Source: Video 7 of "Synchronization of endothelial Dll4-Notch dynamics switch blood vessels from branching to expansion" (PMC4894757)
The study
The authors follow the Notch ligand Dll4 in endothelial cells of growing blood vessels, using mouse embryonic stem cell-derived embryoid bodies that sprout in collagen gel, mouse tissue and computer models, under different levels of Vegf or Dll4.

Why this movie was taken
It is the normal Vegf (50 ng/ml) case for live imaging. The 3Dll4-dVenus cells carry one extra Dll4 copy linked to dVenus, a short-lived fluorescent protein (half-life about 15 min) reporting Dll4 expression. Intensity is shown as a heatmap colour range. Confocal z-stacks were taken every 30 min; the printed clock starts at 0 and reads about 19 h 46 min in the last usable frame. Scale bar 20 µm. Grey 10 µm spheres are arbitrary tracking volumes filling the sprout, not segmented cells; a single sphere marks the sprout tip. Coloured lines are sphere tracks; their colour probably codes time (not stated). The same recording may replay with different sphere sets (many, two neighbours, one).

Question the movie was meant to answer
How does the Dll4 reporter signal vary over time and between neighbouring parts of a sprout, and how does the sprout tip move meanwhile?

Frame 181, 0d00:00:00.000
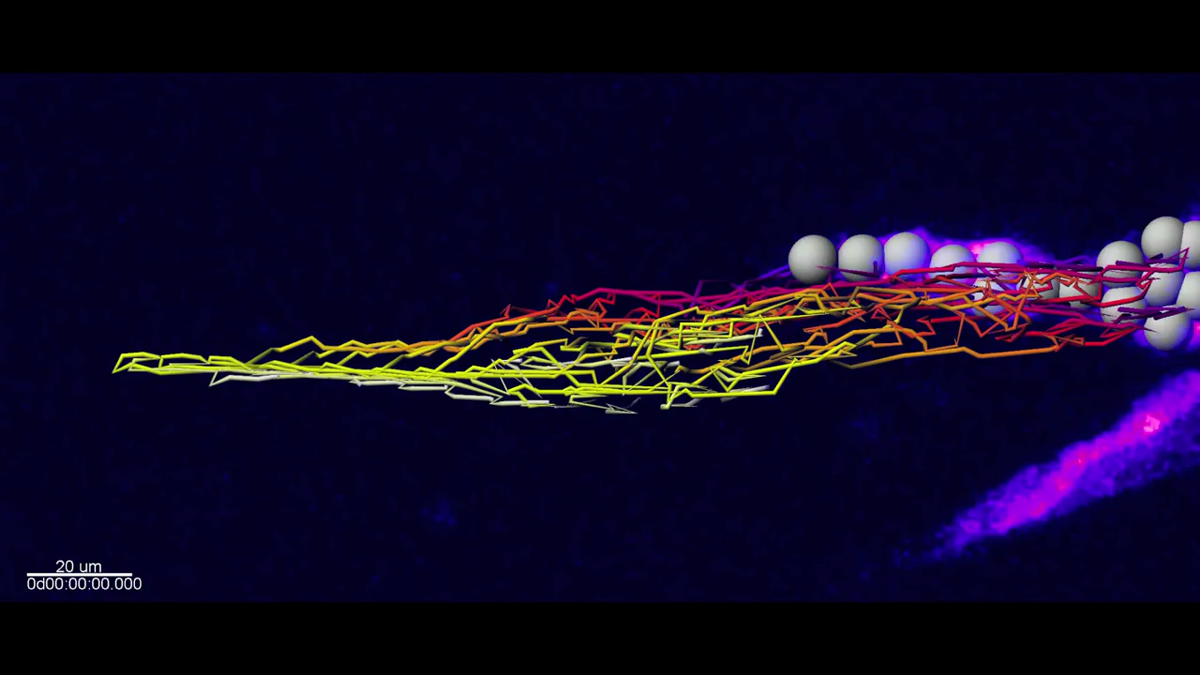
Two endothelial sprouts extend into collagen gel under normal Vegf, and both are already expressing Dll4. In the standard model from other work, Vegf acting through Vegfr2 raises Dll4. Dll4 then activates Notch in the adjacent cell, lowering that cell's Vegf responsiveness and its own Dll4 (PMC4961802). This feedback can sort neighbours into leading tip cells and following stalk cells, and because each step takes time, Dll4 levels may also fluctuate. The short-lived dVenus should follow falls as well as rises in Dll4 expression, within the limits of time points about 20 min apart on the clock and the reporter's maturation time. The experiment asks how this signal varies over time and between neighbouring regions as the sprout advances.

At the start, Dll4 expression is uneven. The unobstructed lower sprout carries moderate reporter signal along its shaft with a few stronger spots, fading toward its tapered tip, where the thinner cell volume may also reduce the signal. In the tracked sprout, a stronger patch lies a little behind the front, though the spheres hide much of the tissue. One frame cannot show whether these differences are stable or fluctuating. The tracks, drawn for the whole recording, already indicate that the front will reach roughly 130 µm farther into the gel.

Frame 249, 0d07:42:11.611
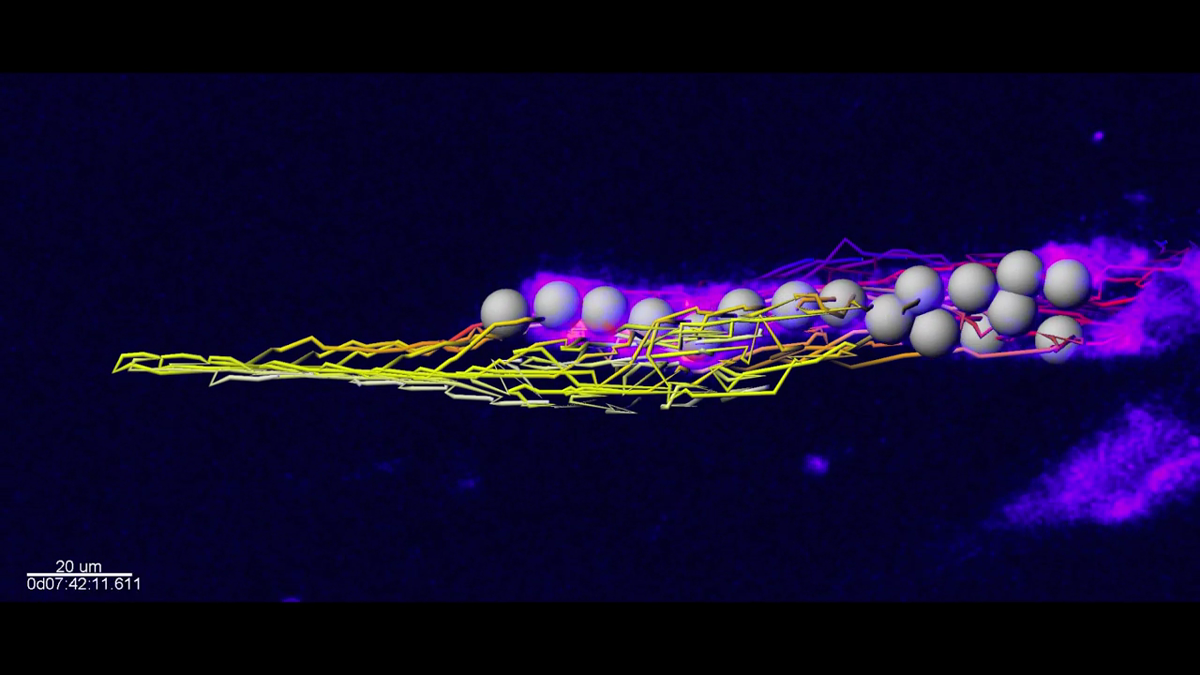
The tracked sprout keeps invading the gel while Dll4 expression near its front falls and recovers twice. Its tip advances about 60 µm, at roughly 9 to 10 µm/h for five hours and then about half that. The dVenus patch behind the tip fades by 2 h, returns between 3 h and 5 h 20 min, partly within 10 µm of the tip, and is low again around 6 h to 6 h 40 min except for a small hotspot about 28 µm back. It is strong again by 7 h 20 min. A short-lived reporter can fade this way if Dll4 expression drops, as Notch feedback from a neighbour could cause. The base shares the second dip but recovers only to a moderate level, so regions differ.

The lower sprout briefly forks, then withdraws its leading end by about 25 µm and becomes broader. Its Dll4 signal dips near 2 h 20 min, rises by 5 h, then falls again and is still diffuse and dim when the tracked sprout has recovered. The shared dips could reflect common Vegf input or softer focus. The different recovery points to local control, though cells moving or changing depth could contribute.

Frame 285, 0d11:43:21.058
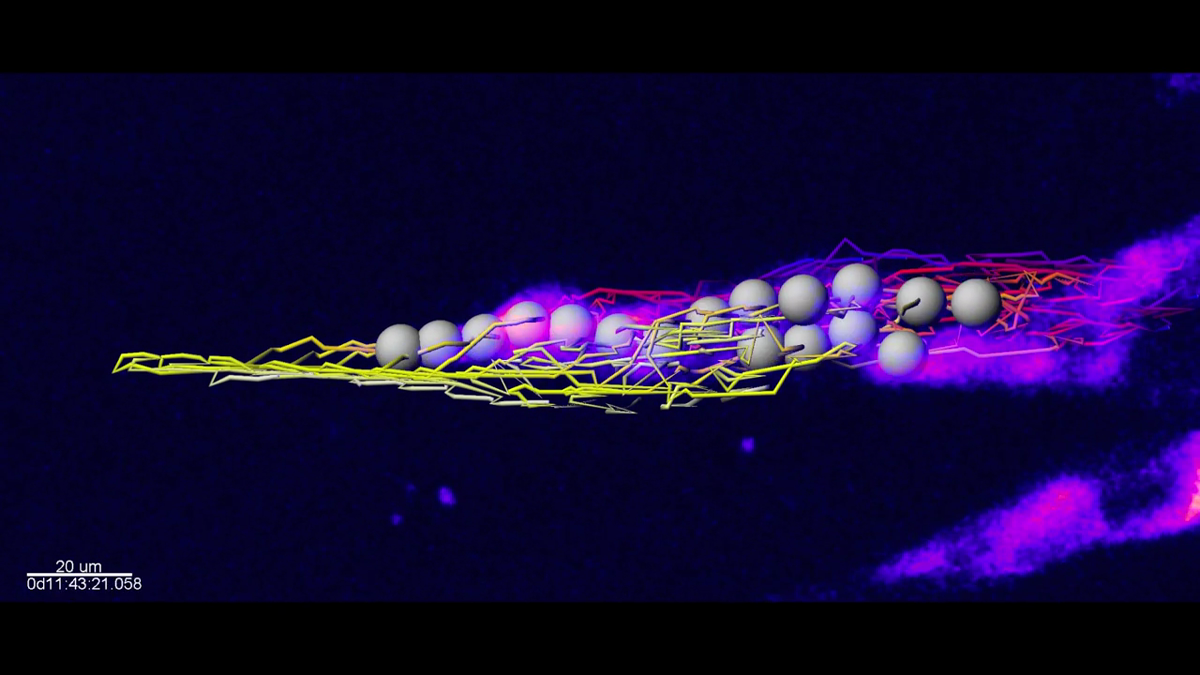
The tracked sprout advances in bursts while its Dll4 expression keeps fluctuating. Its tip moves about 11 µm by 9 h, stalls and slips back slightly until about 11 h, then gains roughly 7 µm in 40 min. The strongest dVenus first lies about 30 to 45 µm behind the tip, flares within 10 µm of it by 9 h 42 min, and is brightest at about 10 h 20 min to 10 h 40 min, during the stall. It is still strong as advance resumes, so high Dll4 close behind the front accompanies both stalling and movement. Cells bunching there could also concentrate the signal.

At the base, dVenus peaks earlier, near 9 h 40 min, and its bright spots are gone by now, so regions of one sprout are not in phase. That fits local Notch feedback, though cell exchange could contribute.

The lower sprout's retraction was temporary: it re-extends about 25 µm, mostly by 9 h 40 min, as Dll4 expression recovers. A low-signal gap then separates its leading part from a brighter rear, perhaps a low-Dll4 cell or a space between cells.

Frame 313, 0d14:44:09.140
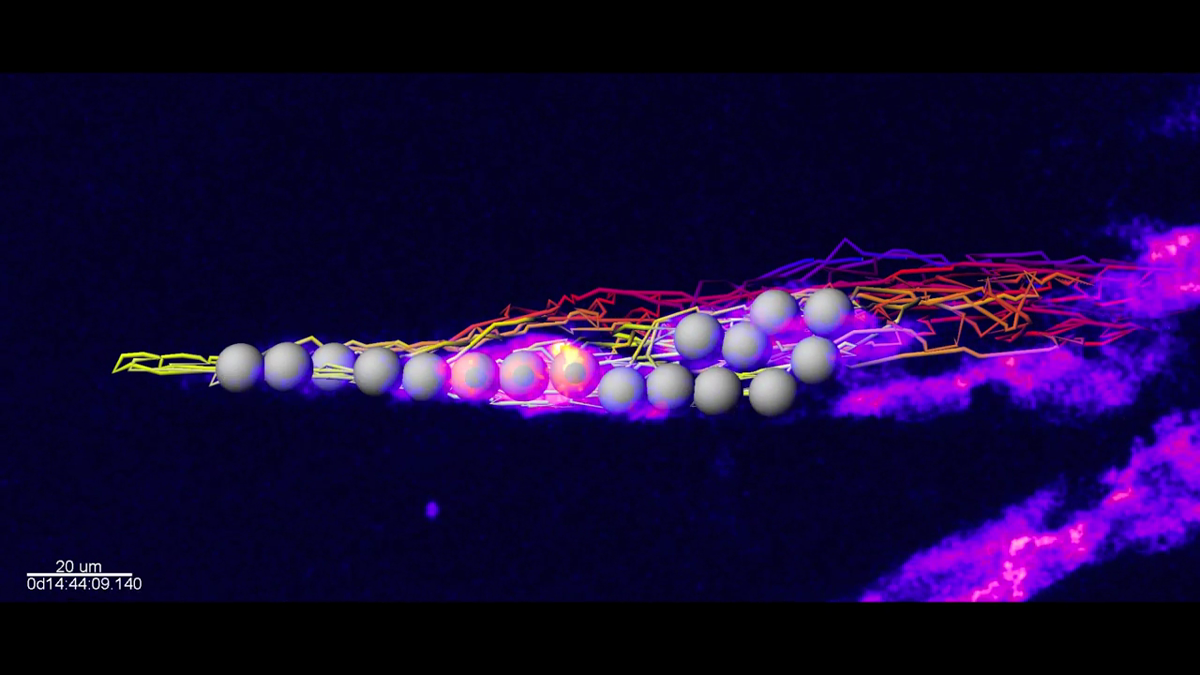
The tracked sprout makes a sustained push into the gel while strong Dll4 expression builds well behind its front. The tip gains about 30 µm in three hours, at roughly 8 to 9 µm/h until 13 h and nearer 12 µm/h afterwards. After a dim spell near 12 h 24 min, a dVenus hotspot is strong by 13 h 44 min, about 40 µm behind the tip, and the bright area is its largest yet by 14 h 24 min. This hotspot edges forward in the gel, staying about 40 to 45 µm behind the tip, while a second patch brightens behind it, about 60 to 64 µm back. The leading stretch stays dim, so fast advance here does not coincide with high signal at the very front. Two neighbouring high-Dll4 cells, or one rounded cell with a dim nucleus, could give the paired patches; a thin leading protrusion would also look dim.

The lower sprout's gap closes by 12 h 24 min, favouring a transient cell rearrangement. It and the tracked sprout's base also brighten after 13 h, so shared Vegf input or an imaging change could contribute to this rise.

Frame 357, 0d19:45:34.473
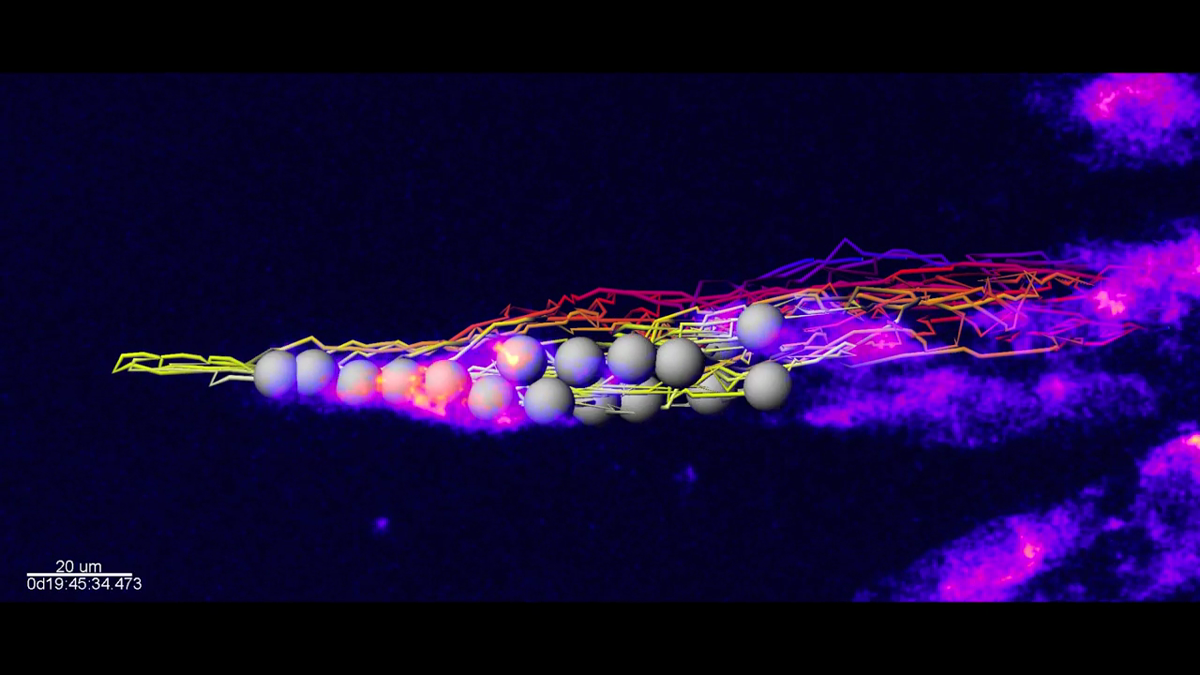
The tracked sprout's front overextends, then retracts toward Dll4-expressing tissue that at first holds its place. The tip surges about 24 µm by 15 h 44 min and sends a thin, filopodium-like process farther ahead. It then wavers within about 10 µm until 17 h 45 min, before slipping back nearly 30 µm in two hours, ending slightly behind its starting position. Between 17 h 24 min and 18 h 25 min the tip withdraws about 15 µm while the bright patches behind it shift by 4 µm or less. The dim leading stretch, probably a protrusion, therefore shortens first, and the blunt front of the bright mass moves back about 9 µm only in the last 40 min.

The Dll4 hotspot splits into separate patches, and the mass as a whole dims after 16 h 30 min. One patch lies about 25 µm behind the tip until 17 h 45 min and within about 10 µm of it at 18 h 45 min, because the tip retreats to it. A broad zone about 20 to 45 µm behind brightens again at the end. Notch feedback could redistribute Dll4 this way, but compaction could also concentrate dVenus.

The lower sprout's gap reopens by 15 h 44 min and persists, so its earlier closure was temporary. Its leading part dims while its rear brightens sharply at 17 h 45 min, arguing against uniform imaging loss.

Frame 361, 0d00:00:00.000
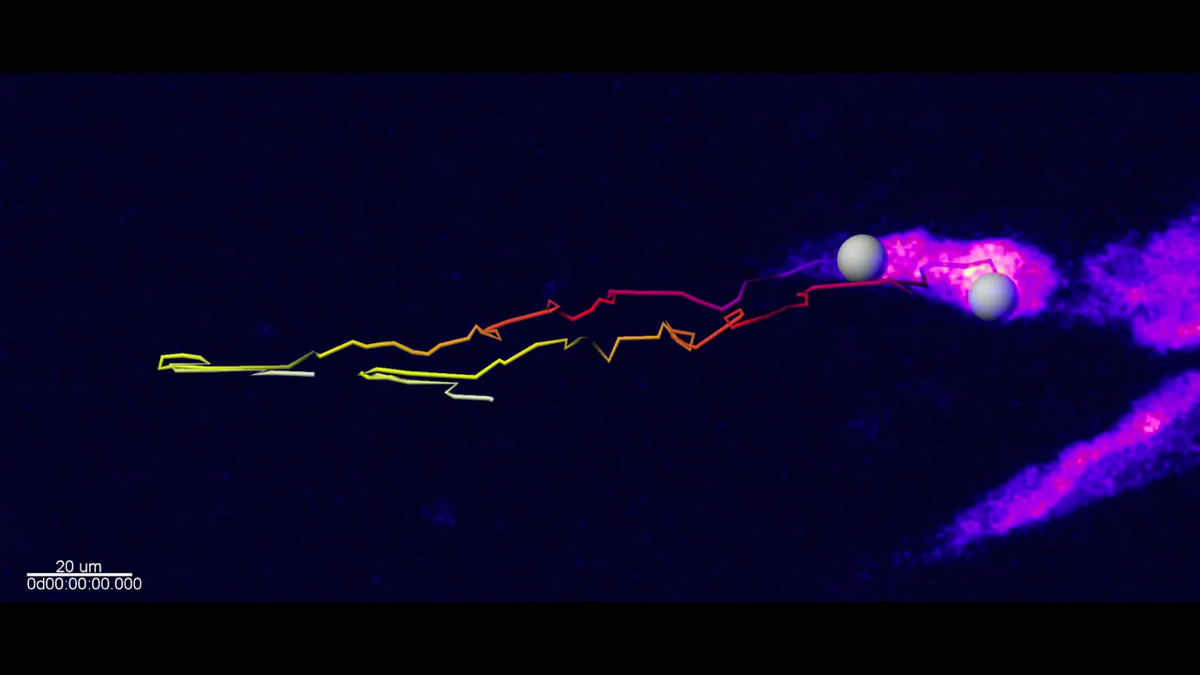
The same sprout is back at its starting state because the recording replays with two tracked neighbouring regions, so the apparent disappearance of tissue is not a biological collapse. With fewer spheres in the way, Dll4 expression can be seen to be graded at the front. The dVenus signal is strongest about 25 µm behind the leading sphere, moderate closer to it, and faint in a thin process beyond. This confirms the initial hotspot behind the front, although the thin process holds little cytoplasm and would look dim anyway. A narrow low-signal gap separates this leading mass from the tissue behind, perhaps a low-Dll4 cell or a space between cells.

The two tracks, drawn for the whole recording, show both regions travelling more than 100 µm and then reversing by roughly 25 to 30 µm, as the tip does. The spheres are arbitrary volumes that do not identify individual cells, so these tracks describe the course of the sprout's front and cannot by themselves show that cell bodies were pulled back with it.

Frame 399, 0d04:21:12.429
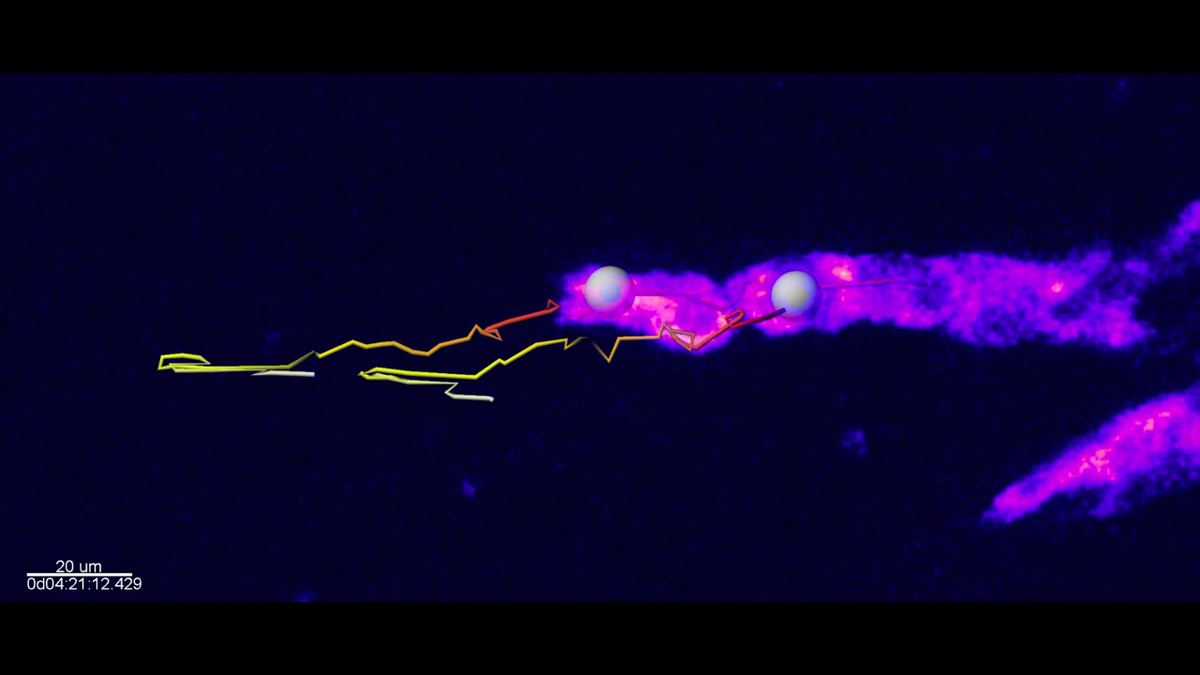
The sprout front invades the gel while Dll4 expression behind it fades and then returns in a new pattern. The leading region travels about 48 µm and the rear about 37 µm. The rear hardly moves in the first 40 min, and at 2 h 40 min it jumps forward and drops back about 10 µm by the next time point with no matching movement of the tissue. These uneven steps therefore probably reflect arbitrary sphere placement more than cells pushing or pulling on one another. Both regions then move about 13 to 15 µm in the last 40 min.

Dll4 expression is not fixed at either position. The initial hotspot fades by 2 h 20 min to a small patch behind the leading region. The dVenus signal flares there and about 20 µm farther back by 3 h 41 min. During the last advance the farther band fades, while signal close to the leading region stays strong. The lower sprout dips and recovers with it, so shared Vegf input or an imaging change may contribute alongside Notch feedback.

The initial low-signal gap fills within 40 min, favouring transient rearrangement or a renewed rise in Dll4. At the base, the signal narrows to a thin strand, perhaps a stretched or low-Dll4 cell.

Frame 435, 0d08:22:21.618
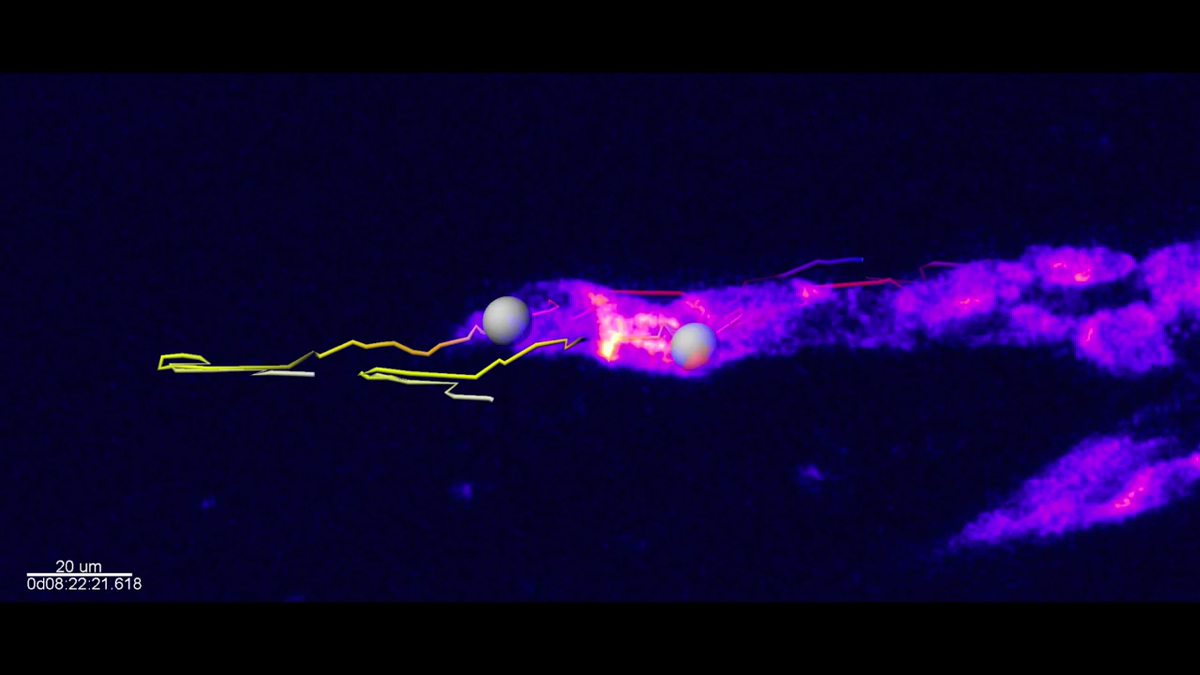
The tracked sprout stalls and then resumes invading, while Dll4 expression recovers first behind its front and later at its base. Both tracked regions barely move until 5 h 21 min, then advance about 20 µm by the end, roughly half of it in the last 40 min. Their spacing stays near 32 to 37 µm, but the spheres are arbitrary volumes, so this does not show how tightly the cells are linked.

The dVenus signal falls across both sprouts from 5 h 41 min and stays generally low until about 6 h 40 min. Fine detail softens in both at the same time, so softer focus may contribute, as may shared Vegf input. Within this dim spell a hotspot strengthens between the tracked regions by 6 h 21 min. It is strong and broader by 7 h 22 min, spreads forward, then becomes strongest nearer the rear region as the leading region dims and surges. Notch feedback or cell crowding could produce this.

The base stays dim until about 7 h, then brightens as patches around a low-signal space, perhaps a low-Dll4 cell, a lumen or separated cells. The lower sprout re-extends by 8 h 22 min.

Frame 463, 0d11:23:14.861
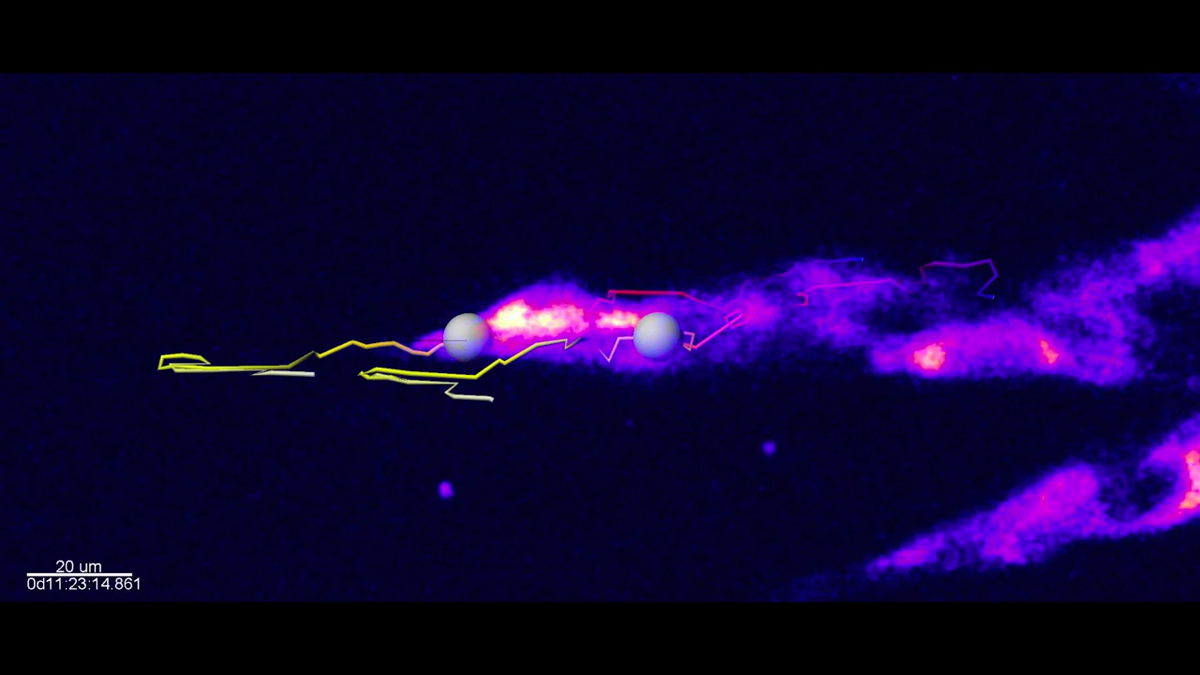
The tracked sprout edges forward, slips back and recovers, while high Dll4 expression shifts from its rear tracked region toward the leading one. Both regions advance about 5 µm by 9 h 22 min, retreat about 4 µm by 10 h 22 min, then regain about 6 µm. Their spacing stays near 36 µm, but because the spheres are arbitrary volumes this describes the front's course rather than links between cells.

The dVenus hotspot spreads forward by 9 h 42 min and is strongest just behind the leading region at 10 h 43 min, after advance has resumed. It remains strong at 11 h 23 min, supporting the earlier finding that high signal accompanies both stalling and movement. Notch-driven switching between neighbours or a high-Dll4 cell moving forward could explain the shift.

The base peaks at 9 h 42 min and then dims, keeping two smaller spots in its lower strand. The lower sprout's rear brightens until 10 h 43 min behind a widening low-signal gap. These different timings favour local regulation, though cell movement could contribute.

